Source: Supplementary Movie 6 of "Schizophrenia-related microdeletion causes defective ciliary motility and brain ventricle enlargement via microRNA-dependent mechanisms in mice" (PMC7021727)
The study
The authors examine the brain ventricles of mice that model this deletion, including mice with one working copy of Dgcr8, a gene needed to make microRNAs. They ask whether the motile cilia on the ependymal cells lining the ventricles work normally.

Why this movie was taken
It is the mutant half of a pair; Supplementary Movie 5 is the matching wild type. It shows a living whole-mount of the lateral ventricle wall, dissected from an 8-month-old Dgcr8+/-;Arl13b-eGFP mouse. The transgene puts green fluorescent protein only in primary and motile cilia, shown here in greyscale, so bright signal reports cilia. There is one panel, with the genotype printed at the top. Scale bar 50 µm. The printed clock runs from 00:00 to 06:39 and is marked "s"; whether this means 6.39 s or 6 min 39 s is not stated, nor is the frame interval.

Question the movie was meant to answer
How do the cilia on the ventricle wall move over time in this genotype, and how regular and coordinated is that movement?

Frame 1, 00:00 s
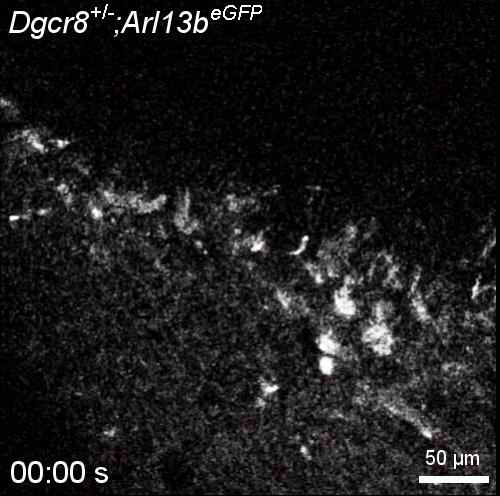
The ependymal cells lining the lateral ventricle each carry a tuft of motile cilia, and Arl13b-eGFP marks the ciliary membrane, so the tufts stand out from nearly dark cell bodies. In a healthy ependyma, dynein arms slide the axonemal doublets to bend each cilium many times a second. Basal bodies aligned within and between cells point the strokes the same way, which moves cerebrospinal fluid along the wall. The experiment asks whether that beating stays regular and coordinated when one copy of Dgcr8 is lost, which could lower the microRNAs that tune ciliary or motor genes.

At the start, this 8-month-old wall still bears cilia: brush-like tufts, some about 20 µm across, sit along the tissue border, and some project toward the dark, probably fluid-filled space. One curved strand, roughly 15 µm long, is plausibly a single cilium or thin bundle caught in a bend. Compact bright patches deeper in the tissue are probably tufts seen end-on or clumped. Neighbouring tufts lean in different directions and coverage is patchy, but a sloping wall crossing the focal plane could produce both. A single frame cannot show beating, so stroke rhythm and coordination remain open.

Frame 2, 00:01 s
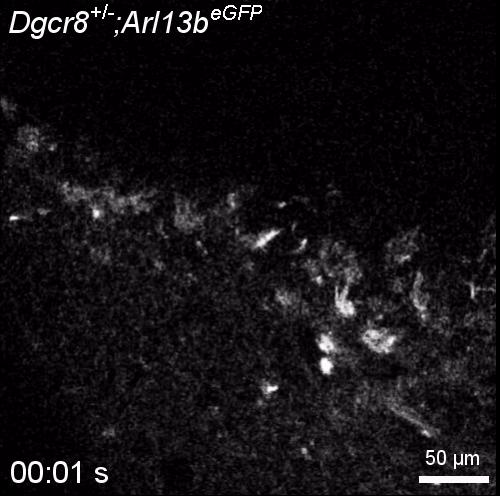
The motile cilia are bending: several tufts change shape while their bases stay put, as expected if dynein drives shafts anchored by basal bodies in a stationary epithelium. At the border, a compact tuft has swung or spread into an oblique streak about 25 µm long, probably many cilia lying together. Deeper in, one tuft now shows two upright prongs above an unmoved base, and its larger neighbour has lost its upward projection, leaving a broad, mottled patch that supports the idea of a tuft seen partly end-on.

Movement is uneven. The paired compact patches and a small deeper one barely change, so they may be slow or clumped tufts, or cilia moving along the viewing axis. The curved strand keeps its place but looks shorter. Its dimming says nothing about the cilium, because the whole tissue, including cilia-free depths, reads about a third dimmer than at 00:00. How much real time one count of the clock represents is not established, so this step could fall within a single beat or span many, and neither beat frequency nor loss of coordination can be judged yet.

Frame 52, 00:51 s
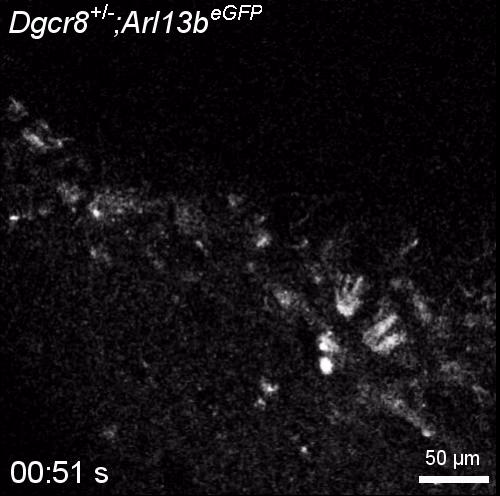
The ependymal tufts beat repeatedly and fairly regularly, but at different rates. One deeper tuft fans its cilia outward around 00:09, 00:23, 00:37 and 00:51, about every 14 counts of the clock, and draws in over a fixed base between strokes. Its larger neighbour projects upward more often, at 00:03, 00:13, 00:23, 00:27, 00:37, 00:41 and 00:51, as expected for a beat of roughly 5 counts caught at scattered phases. About three of its beats fit into one of the first tuft's, so their shared extensions at 00:23, 00:37 and 00:51 can arise without fluid coupling. These are apparent rates: the view is renewed only about every second count, and faster beats could fold down to the same rhythms.

At the border, the curved strand is straight at 00:03 and 00:09 and bent in between, pivoting near one bright end, so its changes in length are probably those of a beating cilium or thin bundle. Straight streaks reappear nearby at 00:37 and 00:43. The paired compact patches stay almost unchanged, which strengthens the case for immotile or clumped cilia, although motion along the viewing axis remains possible. Loss of one Dgcr8 copy therefore leaves dynein-driven motility and, in some tufts, a steady rhythm.

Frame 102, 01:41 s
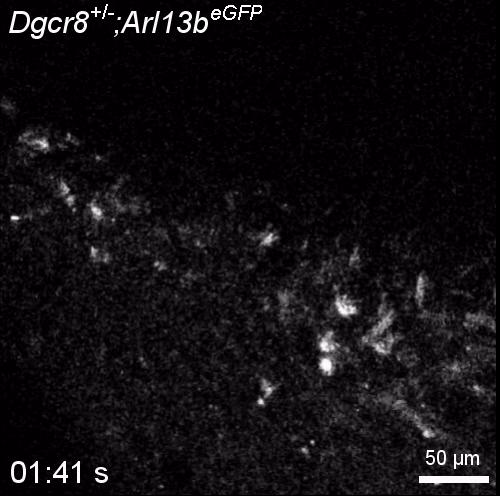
The two neighbouring ependymal tufts are both still beating, but not in step. The first fans outward around 01:06, 01:19 and 01:31, close to the 13 to 14 count rhythm it kept before. The other reaches out several times in each of those cycles, for example at 01:15, 01:23, 01:33 and 01:41. At 01:08 the first is extended alone, and by 01:16 and again at 01:41 the arrangement is reversed. A steady metachronal lag would hold one offset, so these changing offsets fit two fairly regular beats of different frequency better than one irregular one. Aliasing leaves the true frequencies open, and unequal rates in two tufts are not by themselves evidence of a Dgcr8 effect.

Along the border, cilia or thin bundles pass briefly through focus: two nearly parallel streaks at 01:08 suggest locally aligned strokes, and an upright strand seen at 00:59 recurs nearby at 01:41. Deeper in, a long band changes curvature slightly around a fixed bright end, probably several cilia flexing from an anchored base. The paired compact patches remain almost still, so motility continues to differ from tuft to tuft.

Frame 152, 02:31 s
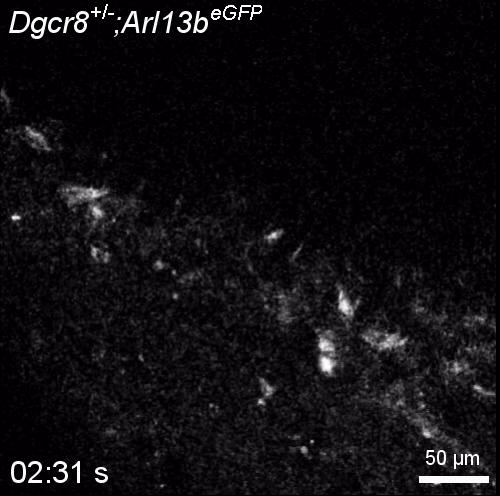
The ependymal tufts keep moving on their own schedules. One neighbour reaches outward around 01:45, 01:56, 02:07, 02:17 and 02:27, so its apparent cycle has shortened to 10 to 11 counts. It could be beating faster, or a slight focus change could be showing different cilia. The other alternates between lying low and sideways (02:05, 02:13, 02:23, 02:31) and rising obliquely (02:09, 02:17, 02:21, 02:25, 02:29). Its cilia are therefore neither stuck nor entangled. A third tuft, toward the tissue from the border, leans over at about 01:59, 02:11 and 02:25, a 13-count rhythm. Further along the border, another tuft lies in a sideways band, probably many cilia bent together.

A faint strand or arc joins the upper of the paired patches to the tuft above at about 02:11 to 02:13 and at 02:23. It appears between that tuft's outward strokes, so it is probably the tuft's own cilia bending back over the patch; neither patch shows a rhythm of its own. Each tuft looks fairly regular, with no common rhythm, but the view is renewed only about every second count, so beats faster than this could be disguised and metachronal order cannot be read.

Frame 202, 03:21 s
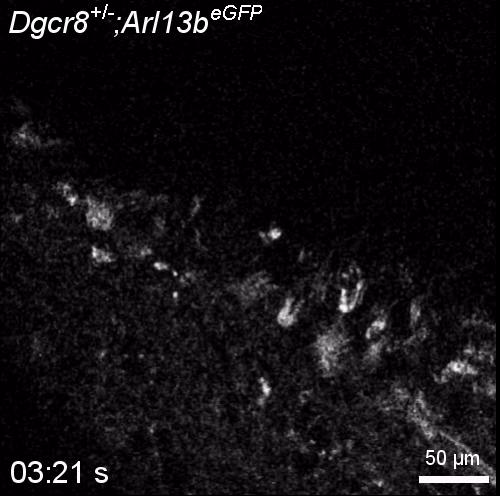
The ependymal cilia are still beating, and one of the two neighbouring tufts clearly bends both ways over its base. It reaches outward at about 02:41, 02:51, 02:59, 03:07 and 03:21, and folds back toward the tissue in between, as an arc over the upper paired patch at 02:55 and as thin strands at 03:04 and 03:17. This makes it more likely that the earlier arc was also this tuft on its backward stroke. Its neighbour keeps alternating, low and spread at about 02:39, 02:47 and 02:55 and raised at about 02:35 and 02:59, before it narrows and curls near 03:13. A third tuft leans over at 02:39, 02:52, 03:06 and 03:17, still its own 13-count rhythm.

The lower paired patch, which had been nearly still, blurs into its partner at 03:13, and by 03:21 both form one diffuse fan. Loosening cilia could do this, but the long band's fixed bright end fades at 03:21 too as a thin line beyond it sharpens, so a slight tissue or focus shift is at least equally plausible. Neighbouring tufts still hold different poses, and their unequal cycles mean that no single rhythm is shared along this stretch of wall.

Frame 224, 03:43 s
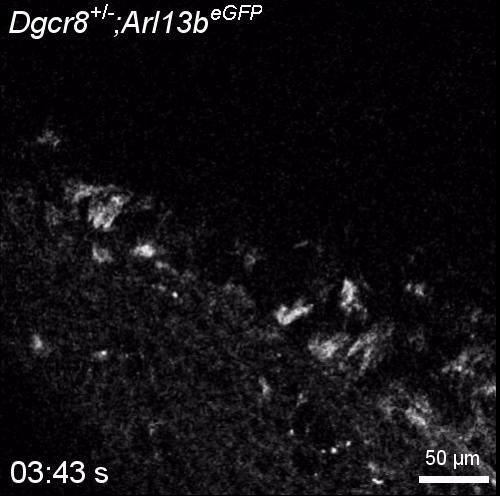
Three adjacent ependymal tufts swing over anchored bases, and two of them share a timing for a few beats. The middle one folds back toward the tissue at 03:25, 03:32 and 03:39, and stands outward at 03:28, 03:36 and 03:43, a cycle of 7 to 8 counts. The tuft on its deeper-wall side switches with it but in a different pose, spreading low whenever the middle one stands, so the offset is held for about three cycles. Hydrodynamic coupling between neighbouring cells could do this; so could two similar frequencies that happen to run together. The third does not follow: it opens into an oblique V at about 03:31 and 03:41 and is compact near 03:36, a separate rhythm of about 10 counts. Because the view is renewed only about every second count, faster beats could produce the same apparent cycles.

The diffuse fan draws in to one compact base by 03:43, near where the upper patch lay, and its cilia now splay and shorten. The lower patch does not come back. A focus or tissue shift that brought a moving tuft into view is therefore likelier than two stuck clumps loosening and re-forming.

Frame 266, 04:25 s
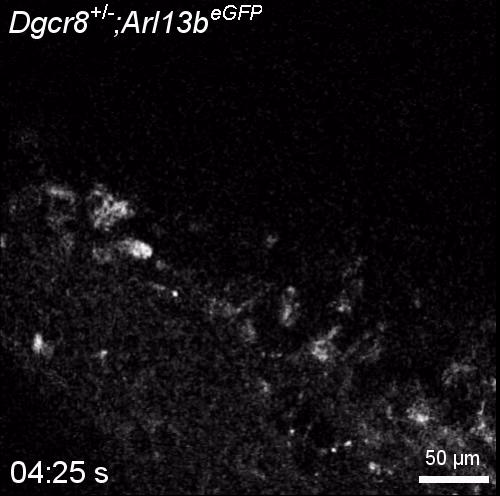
The ependymal tufts keep regular but separate rhythms over anchored bases. The middle tuft stands outward at about 03:43, 03:51, 03:58 and 04:05, so its cycle of 7 to 8 counts has held. Its deeper neighbour no longer keeps a clear offset from it, so the brief partnership did not last, which weakens hydrodynamic locking and favours similar but unequal frequencies. The third tuft leans out as an oblique hook or V at about 03:43, 03:52, 04:01, 04:10 and 04:19 and is steep or compact in between, a steady beat of about 9 counts rather than irregular strokes. The tuft that replaced the paired patches has a compact base and throws out a prong or band more slowly, about every 15 counts.

Further along the wall, a bright tuft has come into view and moves slowest of all. Its cilia lie low toward one side from 03:47 to 04:00, draw in, arch back to a fainter patch from 04:07 to about 04:23, then draw in again. A tuft above it stretches obliquely about every 20 counts. Several tufts around the middle one are fainter by 04:25 while deep bright spots hold their place, so a focus or tilt change is likelier than loss of cilia. Neighbouring tufts on this wall therefore differ severalfold in apparent rate.

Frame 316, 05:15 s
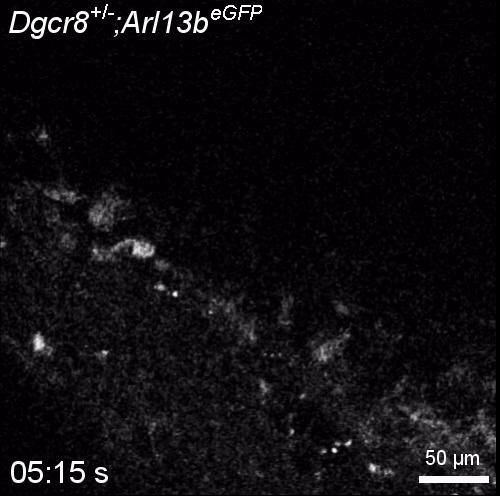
The cilia on one ependymal cell, or a few adjoining ones, bend together over a base that stays put. This brightest border tuft is compact until 04:42, lies as a dense sideways band about 34 µm long from 04:48 to 04:58, draws in step by step to 05:09, then arches back to a fainter patch from about 05:13. It passes through the same lying and arched poses as 60 to 66 counts earlier, so this is a repeating stroke. Its compact base is already about 17 µm across, so the shafts need project only a similar distance beyond it, within the 8 to 20 µm reported for ependymal cilia (PMC2791093). The shared bend suggests that orientation within this tuft is largely common.

The tuft just above follows its own cycle, stretching obliquely and rounding up about every 18 counts. A border tuft nearer the middle of the field still leans out about every 8 counts, at 04:27, 04:35, 04:43 and 04:51, and the tuft where the paired patches lay extends about every 15. Each rhythm is fairly regular, but they differ up to about eightfold. Beats close to a whole multiple of the imaging rate would also look slow, so the true frequencies remain open.

Several tufts further along are fainter by 05:15, while deep spots persist, so focus loss is likelier than ciliary arrest.

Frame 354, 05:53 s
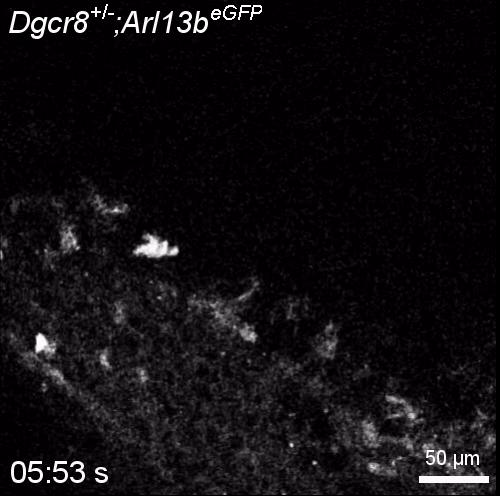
The ciliary tuft that arched back over the tissue at 05:15 now lies the opposite way over a base that has hardly moved, so dynein-driven bending can carry these cilia through a wide arc. It is still arched at 05:21, compact by 05:28, a fan of upright prongs at 05:40, leaning at 05:47 and low on the far side by 05:53. At 05:47 several prongs run nearly parallel, which strengthens the case for shared orientation within the tuft. So ordered a sequence may be a slow sweep, but could also be many fast, regular beats sampled stroboscopically.

Neighbouring tufts follow other paths: one further along stretches obliquely at 05:40, blurs by 05:47 and stands upright at 05:53, so coordination between tufts remains unproven. Deep spots that had held their place have now faded as new patches and a band at the tissue edge appear, so the focal plane has probably shifted, and brightening of the sweeping tuft need not be ciliary change.

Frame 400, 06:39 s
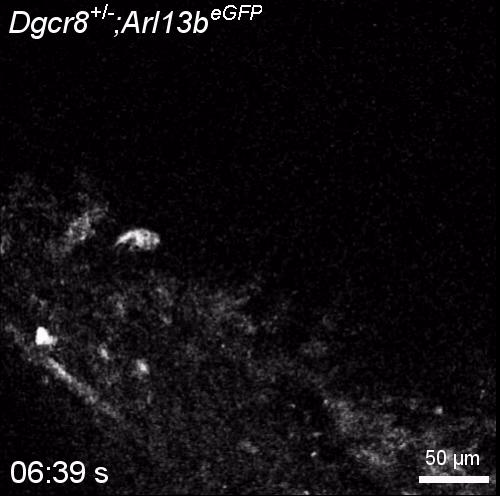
The cilia of the brightest ependymal tuft run through the same series of poses again, which shows a repeating stroke. They lie low with a few prongs at 05:53, arch over by 06:01, flatten and tilt, stand as an upright fan at 06:24, then return to the pronged and arched poses at 06:31 and 06:39. The arch also appeared at about 04:07 and 05:13, so successive intervals are about 66, 46 and 38 counts: the order of poses is constant, while the apparent cycle shortens. Shape changes in small steps from each view to the next, as in a truly slow stroke, but a faster beat near a multiple of the imaging rate would look the same, and a small change in its frequency would alter the apparent cycle strongly. These views cannot decide between them.

The tuft beside it keeps a shorter cycle of roughly 16 to 22 counts, stretching obliquely at about 06:01, 06:16 and 06:39, so the two share no rhythm although they lie close together.

Tufts further along fade to haze while a straight, unmoving band at the far edge of the tissue sharpens. Several structures, the bright tuft included, shift together by roughly 3 to 5 µm in the last few counts, pointing to tissue drift rather than arrest. Dgcr8+/- cilia clearly remain motile; a deficit in true rate or coordination needs the wild type and faster sampling.

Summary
Ependymal cells anchor tufts of motile cilia through basal bodies, and dynein-driven bending of each shaft would normally move cerebrospinal fluid along the ventricle wall. In this Dgcr8+/- wall, many Arl13b-eGFP-labelled tufts bend over stationary bases throughout the movie, and several do so regularly but at different apparent rates. Two neighbouring tufts first cycle about every 14 and every 5 counts of the clock, so they coincide at 00:23, 00:37 and 00:51 without needing to be coupled. The first shortens its cycle to 10 to 11 counts by 02:31 and 7 to 8 by 03:43. From 03:21 to 03:43 the two hold a fixed offset for about three cycles, then lose it. Paired patches that looked still blur into a fan by 03:21, and a moving tuft is seen in their place, probably after a focus shift. From 03:47, one bright tuft sweeps its cilia together through a wide arc, and its arched pose returns at about 05:13, 06:01 and 06:39. Early tufts fade and others appear by 05:15–06:39, probably through drift or focus change rather than cilia being lost.

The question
The movie answers this partly. Dgcr8+/- cilia remain motile, and within single tufts the strokes are often regular: a border tuft leans out every 8 to 10 counts from 03:43 to 04:51, its neighbour stands every 7 to 8 until about 04:05, and the tuft above the bright one cycles about every 18 to 20. Between tufts there is no common rhythm; apparent cycles run from about 5 to about 60 counts. In the still part of the matching wild-type clip, apparent rhythms are faster and less spread: a typical active patch repeats about every 2.5 images, against 4 to 5 here. That fits slower or less uniform beating in the mutant, but it is one clip of each, possibly of different wall regions, and beats above half the imaging rate would be disguised. The clock does not settle true frequency: it advances one count per movie frame in all the clips viewed, and here nearly every image fills two counts. If it means seconds and sixtieths of a second, images come about 30 times a second and the wild-type rhythm is near 12 Hz, close to the 11.4 Hz measured in mouse ventricle slices (PMC2791093). That reading is a guess.

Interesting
First, cilia within the bright tuft bend alike while tufts close by follow other cycles (04:07–06:39). Timing may be tighter within a cell or small cell group than between groups. I am confident of the different apparent rhythms, less so of true frequencies, since aliasing could exaggerate small differences. Imaging at 200 frames per second or more, with basal-body and cell-border labels and tracer beads, would test this.

Second, two tufts appear to speed up: one goes from 14 to about 7 counts, and another from about 13 to 8, between the start and 04:51. Warming, handling or a focus shift onto other cilia could cause it, and if the true beat lies above half the imaging rate the change could even be a slowing. A z-stack and faster imaging of the same tufts would separate these.

Third, a straight, unmoving band about 70 µm long sharpens at the far tissue edge by 06:39. It is too long for one cilium, so it may be cilia along a fold or autofluorescent tissue. Long diffuse bands also lie in the wild-type wall, so it is probably not a mutant feature. Acetylated-tubulin staining, a z-stack and an eGFP-negative control would separate the possibilities.

